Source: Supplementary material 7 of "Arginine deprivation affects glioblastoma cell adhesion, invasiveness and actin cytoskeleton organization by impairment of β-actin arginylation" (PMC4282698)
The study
The authors culture human glioblastoma lines in complete medium or in medium lacking arginine or lysine, in some experiments adding the missing amino acid back, and examine cell shape, movement, adhesion and the actin cytoskeleton.

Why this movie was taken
It belongs to a small set of live-cell films that appears to accompany the cell morphology and re-supplementation experiments. The file has no descriptive caption, so the medium used here (complete, arginine-free, lysine-free, or with the amino acid added back) is not known. The cells are most likely U251, the line used for the re-supplementation test, but this is not stated for this file. It is a single grey transmitted-light view with no evident fluorescent marker. The printed clock runs from 0 to 72,005 s (about 20 h) over 81 frames, so about 15 min per frame. Scale bar 50 µm.

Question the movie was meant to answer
How do the shape, cell edges and movement of glioblastoma cells behave over many hours in the medium being tested?

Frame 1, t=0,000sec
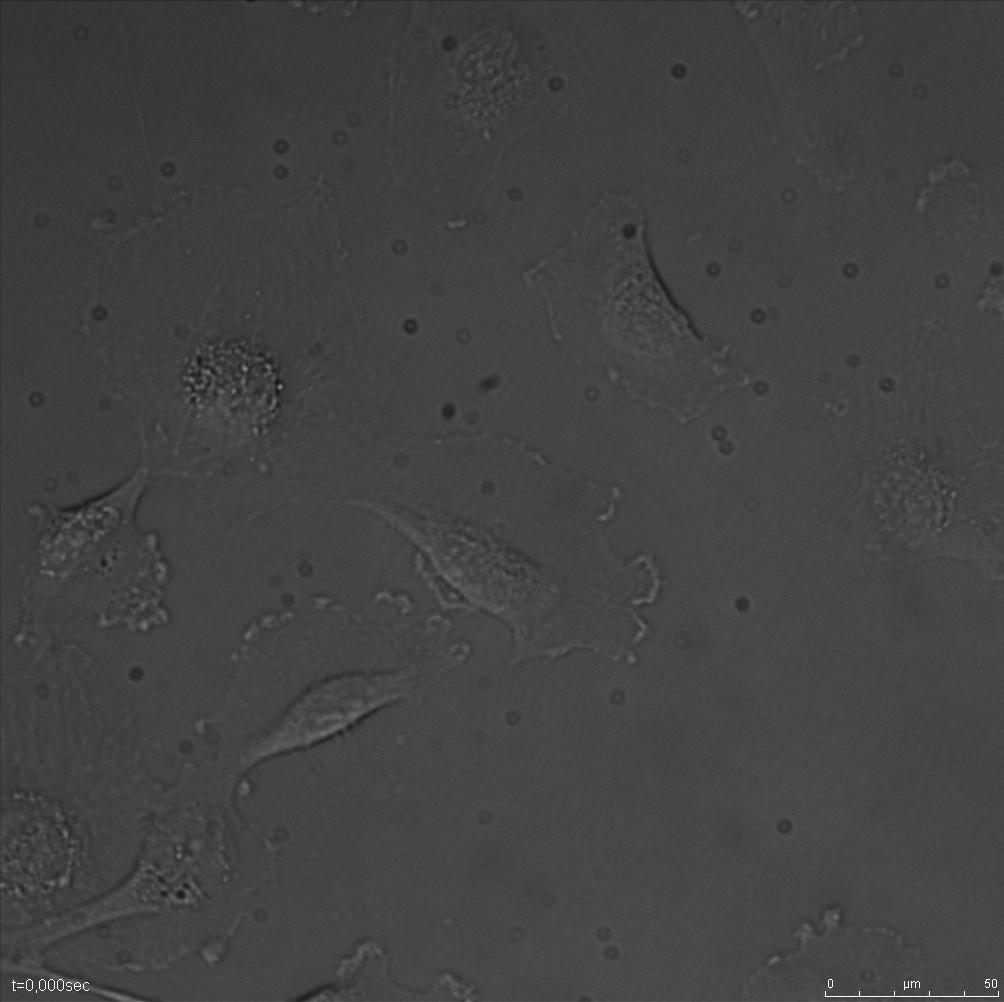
These glioblastoma cells crawl on a flat substrate by coupling actin assembly at the front to adhesion and myosin contraction behind. In migrating cells generally, Arp2/3-branched actin pushes out a thin lamellipodium, integrin adhesions anchor it, and actomyosin pulls the body and tail along; where the front fails to adhere, it folds back as a ruffle. Arginine feeds protein synthesis, nitric oxide and polyamines, and in other cells is also added to β-actin after translation, which supports lamellipodia. Losing it could therefore weaken the edge, whereas lysine withdrawal tests for general amino acid shortage. The medium here is unknown, so the frame alone cannot assign a condition.

At the start the cells are sparse, attached and well spread, and several look polarised. The central cell spreads a broad lamella with thick, curled edges, probably ruffles, opposite a tapering tail. Its spindle-bodied neighbour holds a wide, thin sheet on one side, also rimmed by ruffle-like folds, while its other side is smooth and taut, suggesting contractile tension. Large flat cells show granules, probably vesicles and organelles, crowded around the nucleus, and faint parallel striations that may be stress fibres. The protrusive machinery thus appears assembled, but whether these edges are advancing, ruffling in place or retracting needs later frames.

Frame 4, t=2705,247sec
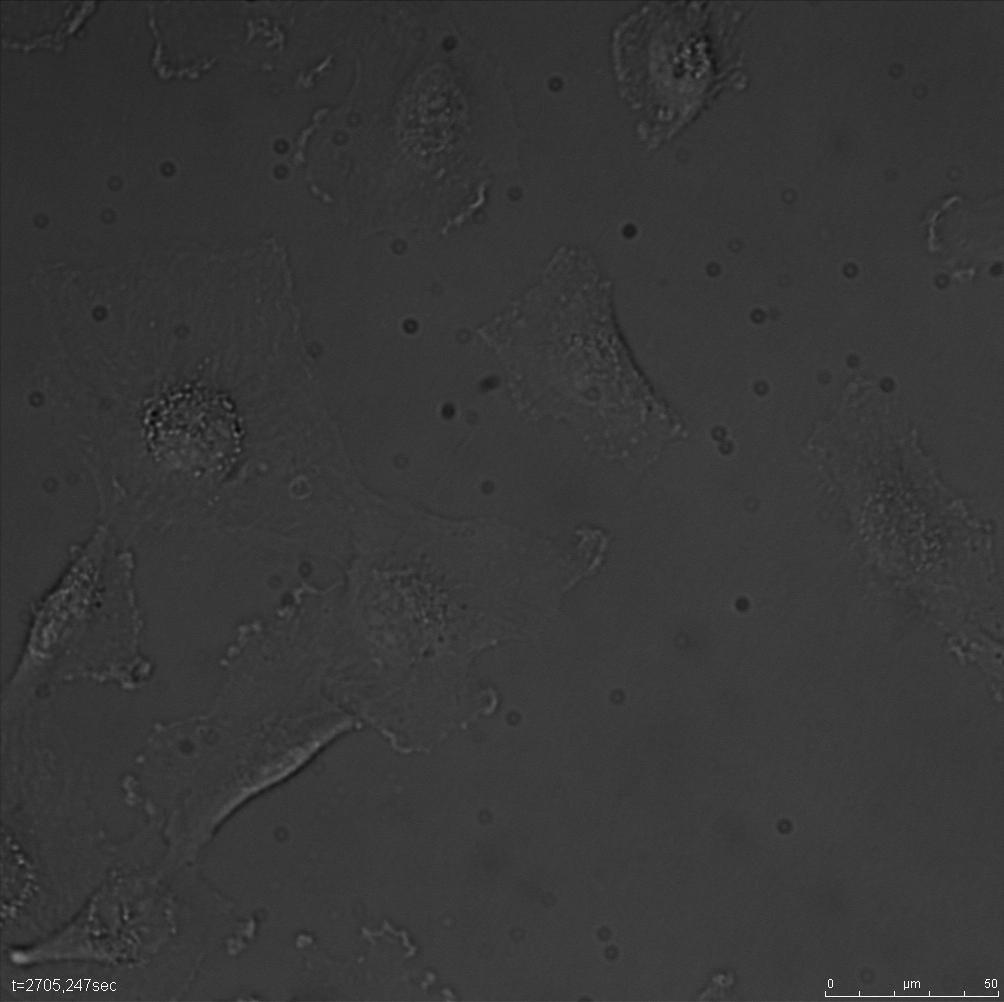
These cells are rebuilding their edges faster than they relocate. Most bodies shift together while fixed specks stay put, so stage drift probably accounts for much of the apparent travel, and movement has to be judged between neighbours. The central cell has drawn in its tapering tail and its body has flattened. It has lost much of its ruffled front, keeping one narrow ruffle-tipped projection and extending a lobe beside the spindle-bodied neighbour. Its initial polarity was therefore not stable, probably because adhesion and contraction shifted to a new axis.

Ruffles disappear and reappear elsewhere within one or two 15-minute steps: the triangular cell loses curled edges but keeps its taut side, while a large flat cell above it gains new folds. This fits fast Arp2/3-type actin turnover with incomplete adhesion. Near the upper margin, a cell with a long tail has become compact and thicker, consistent with rear release and contraction. Such active edges do not identify the medium.

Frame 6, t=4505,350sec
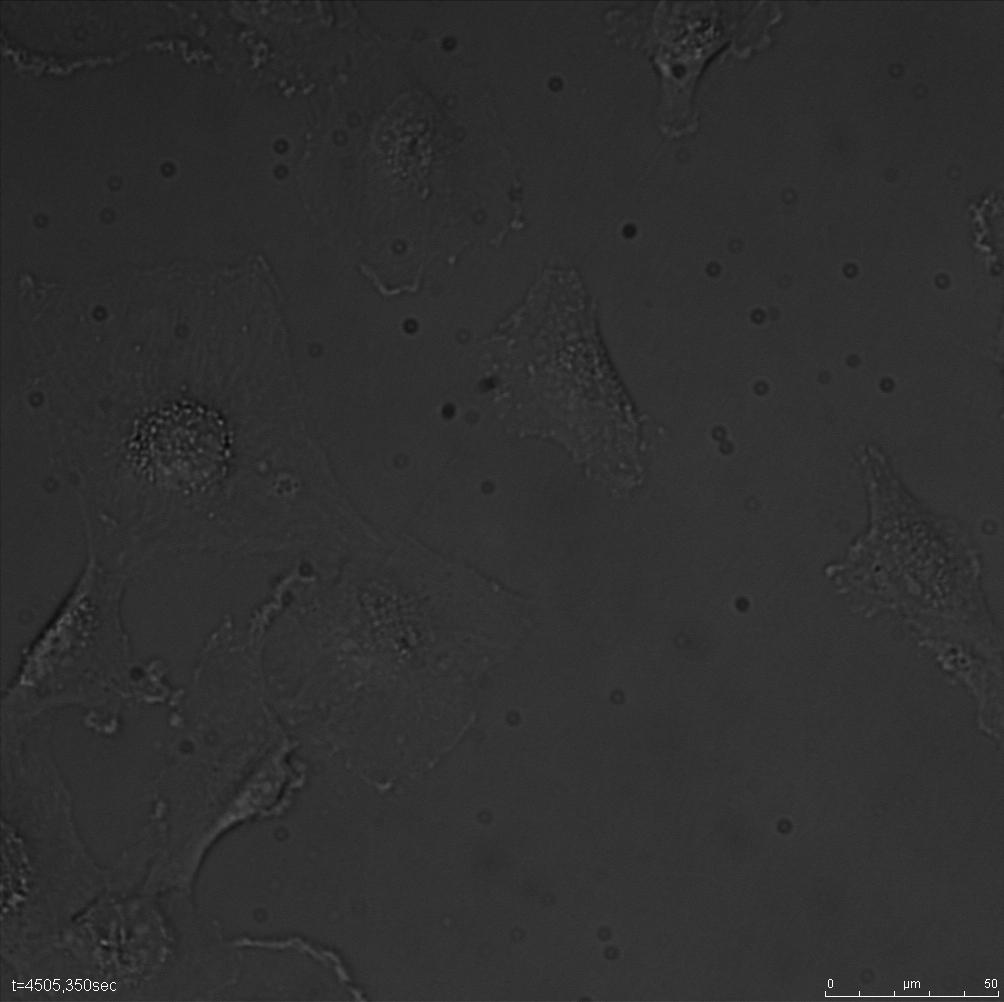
The cells keep cycling through adhesion, retraction and re-spreading, and a few parts of cells now also move relative to their neighbours. The spindle-bodied cell beside the central cell withdraws its upper end by about 11 µm beyond the shared drift in the first 15 minutes while its lower side stays taut. Only in the next step do ruffles form at the freed end, suggesting that an adhesion let go first and actin assembly resumed once tension fell. The lowest-left cell likewise loses its thick tail within one step.

The cell at the upper margin first rounds up, then puts out a process ending in a spread foot, so its earlier compaction was reversible contraction rather than lasting damage. The central cell loses its ruffle-tipped projection while its lower lobe broadens and smooths, probably because that edge is adhering. The large cell above the triangular one shifts its ruffles to its lower margin, yet its nucleus stays within about 3-4 µm of the drifting substrate and does not follow, so protrusion is not yet coupled to travel.

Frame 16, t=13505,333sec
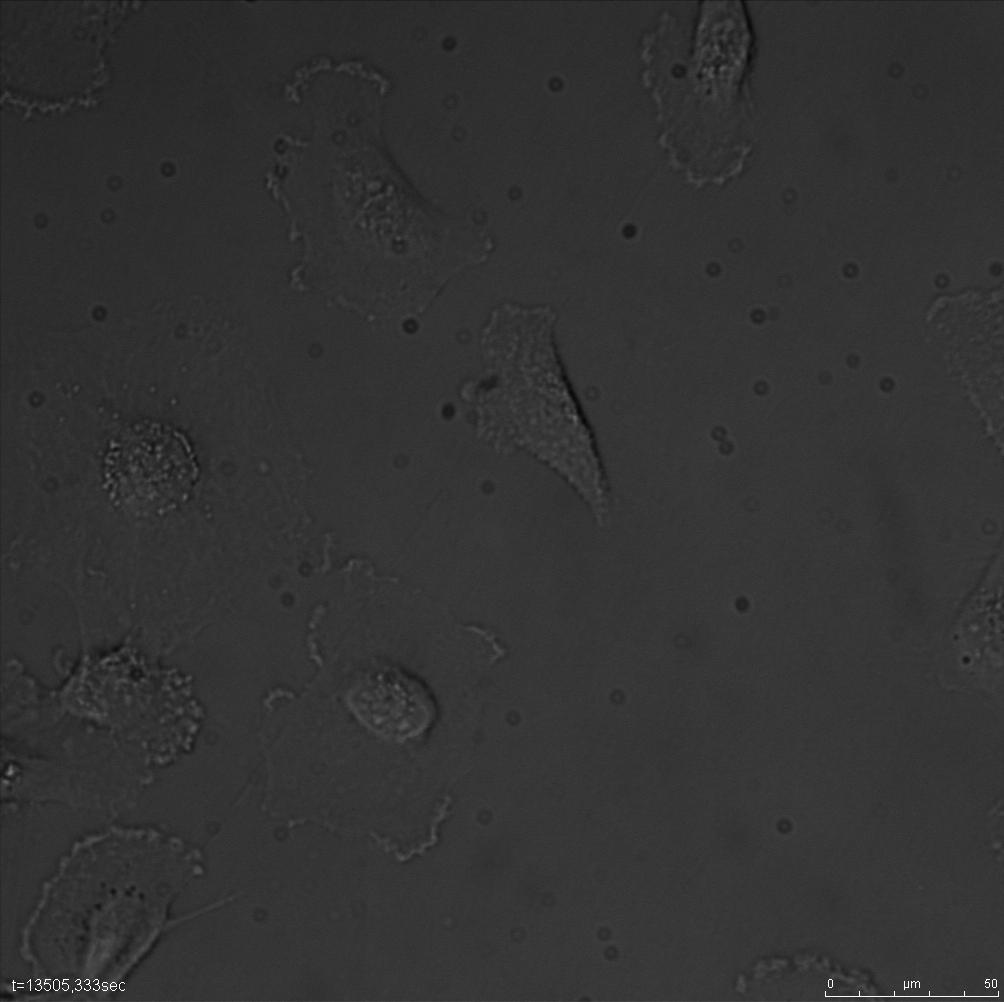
These cells can now be seen to migrate, not only remodel their edges, but each does so on its own schedule. The spindle-bodied cell gives up its taut shape within about 30 minutes, spreading a ruffled sheet around its body. It then re-elongates and moves roughly 45 µm beyond the shared drift, ending with a fan-shaped lamella and a thin trailing strand, probably a retraction fibre. A second spindle-shaped cell, nearer the left margin, first extends a wide sheet, then shortens into a thick body that shifts roughly 20 µm toward where that sheet lay, as expected if contraction pulls the body forward once rear adhesions release.

The central cell, by now broad and flat, loses its long straight edge. Its body domes up while ruffled arcs still ring the lamella; contraction or early mitotic rounding could explain this. The triangular cell sharpens into a taut wedge yet barely relocates. The large cell above it now ruffles mainly along its upper and side margins but has moved only about 10 µm, so ruffling there still buys little travel.

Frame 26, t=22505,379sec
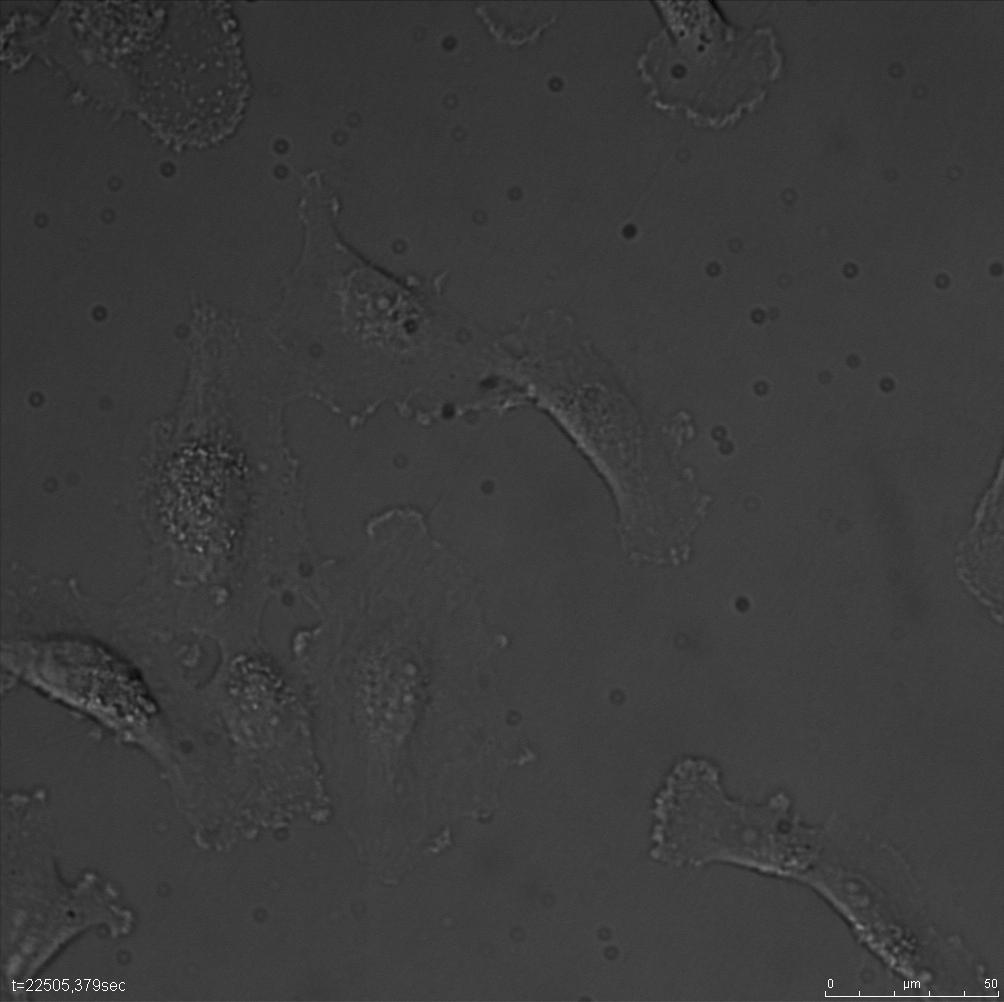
The cells still convert actin turnover into crawling after six hours, and some now meet. The cell above the triangular one first pulls taut behind a ruffled front, then flattens and advances about 30 µm until its lamella reaches the triangular cell's rear. That cell lengthens away from it and swaps sides: its formerly taut flank becomes a thin lamella while the opposite flank tightens, so contractility has probably moved across the cell. Contact might reinforce this escape, but its far tip was already spreading before they met.

The domed cell re-flattens almost in place and shows long striations, possibly stress fibres. With no division seen, reversible contraction now fits better than early mitosis. To its left, the granular cell elongates, while the cell below, briefly tethered to it by taut strands, shifts about 35 µm toward the flattened cell, consistent with rear adhesions releasing. Ruffling and traction remain effective, whatever the medium.

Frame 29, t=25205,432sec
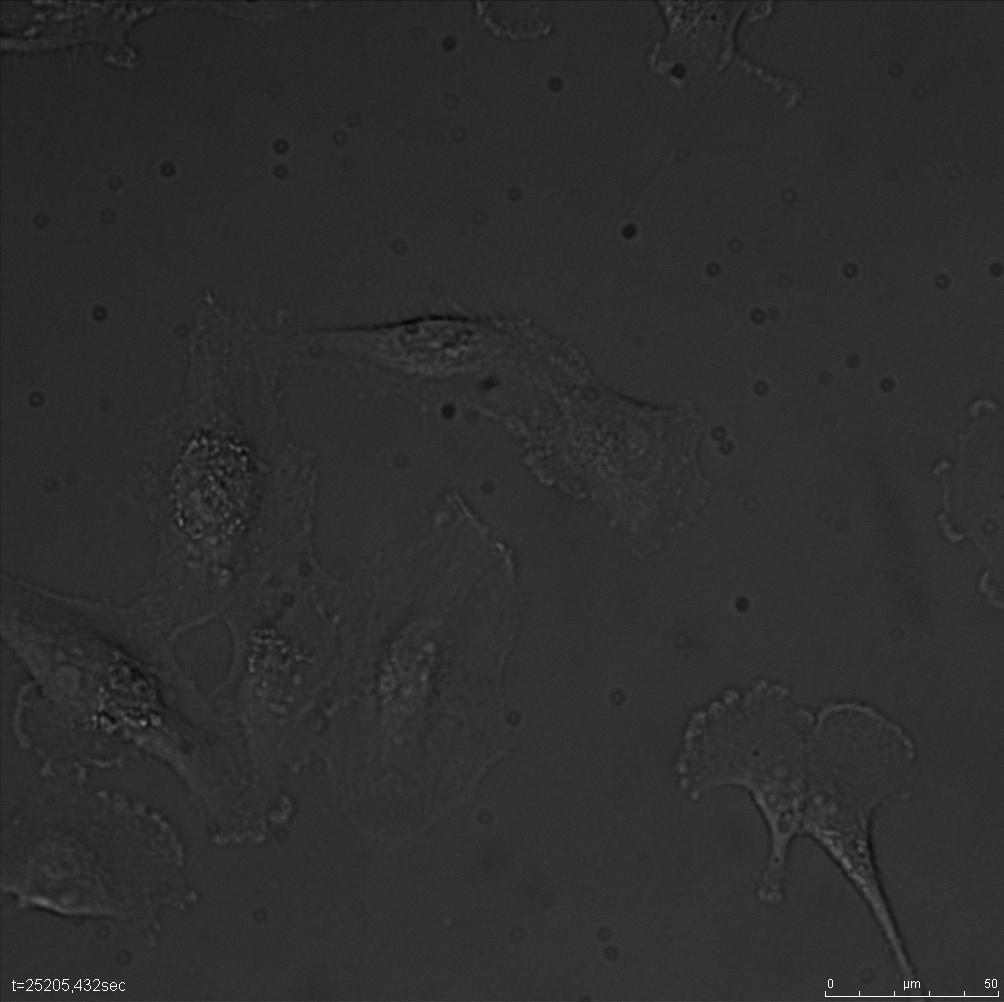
The cells keep turning contractile flanks into protrusive ones, and these reversals do not settle into lasting polarity. The triangular cell swaps sides again: its taut flank first breaks into small ruffles, then spreads as a wide lamella while the opposite edge tightens, and its nucleus moves little. This weakens the idea that contact was driving it away from its neighbour. That neighbour protrudes from its own taut side for about 30 minutes, then collapses within one step into a taut spindle, its body shifting roughly 16 µm toward the contact. Local antagonism between Rac-driven actin assembly and Rho-driven myosin contraction could explain such switching.

The granular spindle cell at the left margin flattens and fans out below, while a gap between it and its neighbours widens behind smooth, probably tensed edges. At lower right, two touching cells, each with its own nucleus, rebuild their fronts into side-by-side fans as their trailing cytoplasm narrows into separate tails. Protrusion and contraction both remain strong at seven hours.

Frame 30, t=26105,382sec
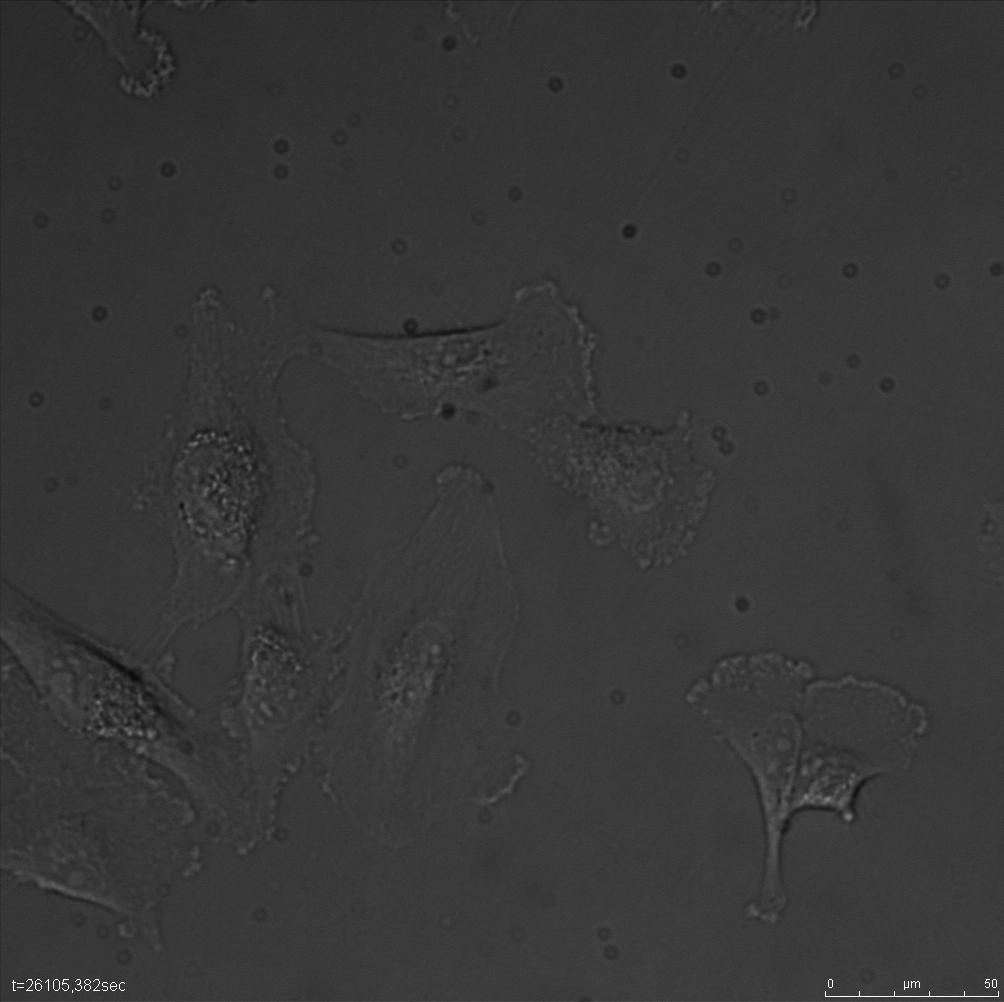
Tension is releasing and redistributing across these cells, and local detachment sets the pace. In the lower-right pair, the longer tail, which had run beyond the lower margin, retracts by at least 55 µm within one 15-minute step, leaving that cell a short, taut rear, while both ruffled fronts persist and the partner keeps its own tail. This fits sudden failure of rear adhesions under actomyosin pull. The border between the two cells stays intact through the recoil, so the release was local to one cell.

The cell that had collapsed into a taut spindle already re-spreads: it keeps its tense upper edge but puts out a broad ruffled lamella toward the triangular cell. That cell pulls back its facing flank as its body shifts away, so contact-driven repulsion becomes plausible again, though timing alone cannot prove it.

Among the left-hand cells, the bridge between the granular cell and the spindle cell gives way, leaving a thin strand beside their widened gap. Below, the lowest-left cell's sheet meets or underlaps the spindle cell, closing the space between them.

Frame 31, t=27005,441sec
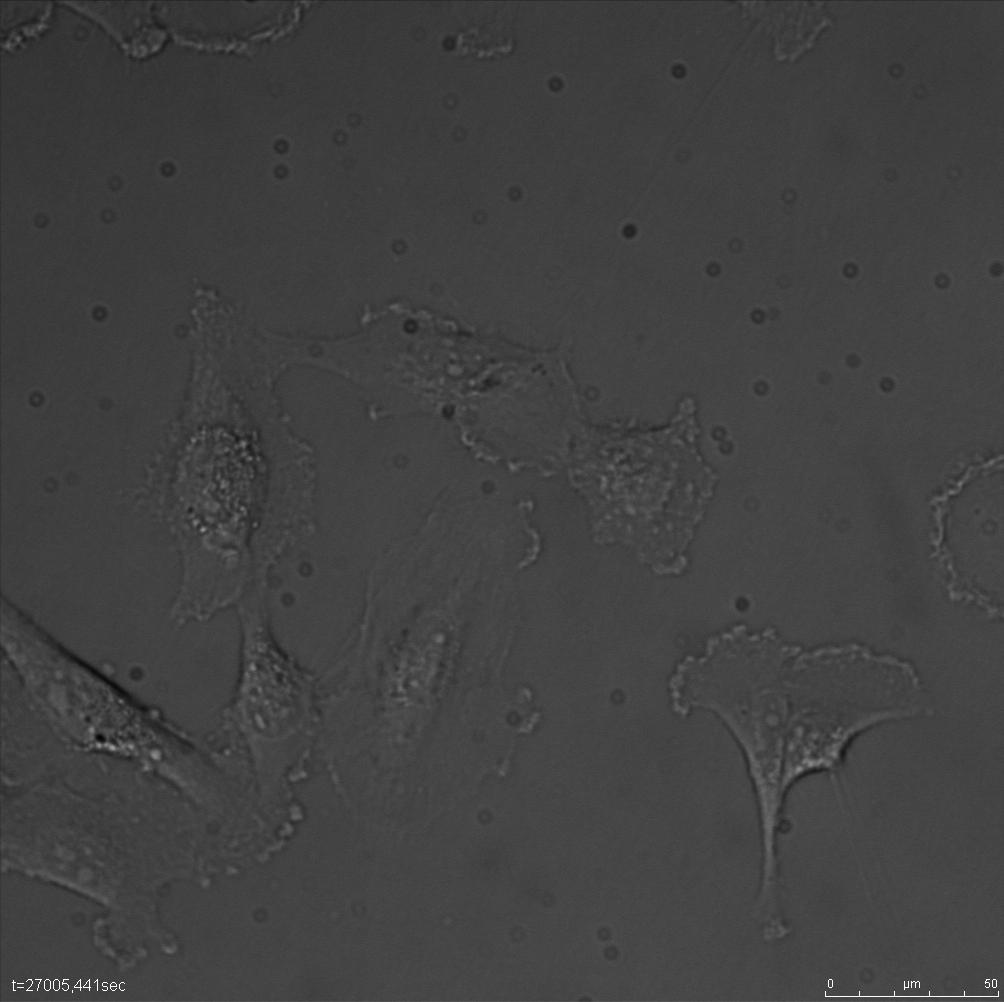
The cells keep shifting tension and actin assembly between edges without losing the ability to do either. The cell above the triangular one reverses most clearly: its long taut upper edge relaxes and ruffles, its side lamella withdraws to leave thin straight strands, probably retraction fibres, and its formerly quiet lower edge pushes out a new ruffled sheet by about 13 µm. This sheet now reaches the triangular cell, which draws in its facing flank but stays in contact, so any repulsion is incomplete.

The lower-right pair advances about 7 µm as its short rear pulls in, trailing fine fibres where the longer tail had released; this supports rear detachment. The remaining tail is still anchored.

Below the granular cell, its small neighbour narrows into a tense teardrop on a thin neck, and the left-margin spindle cell loses its edge sheet and tightens. At the right margin, a cell drives a broad ruffled lamella into view.

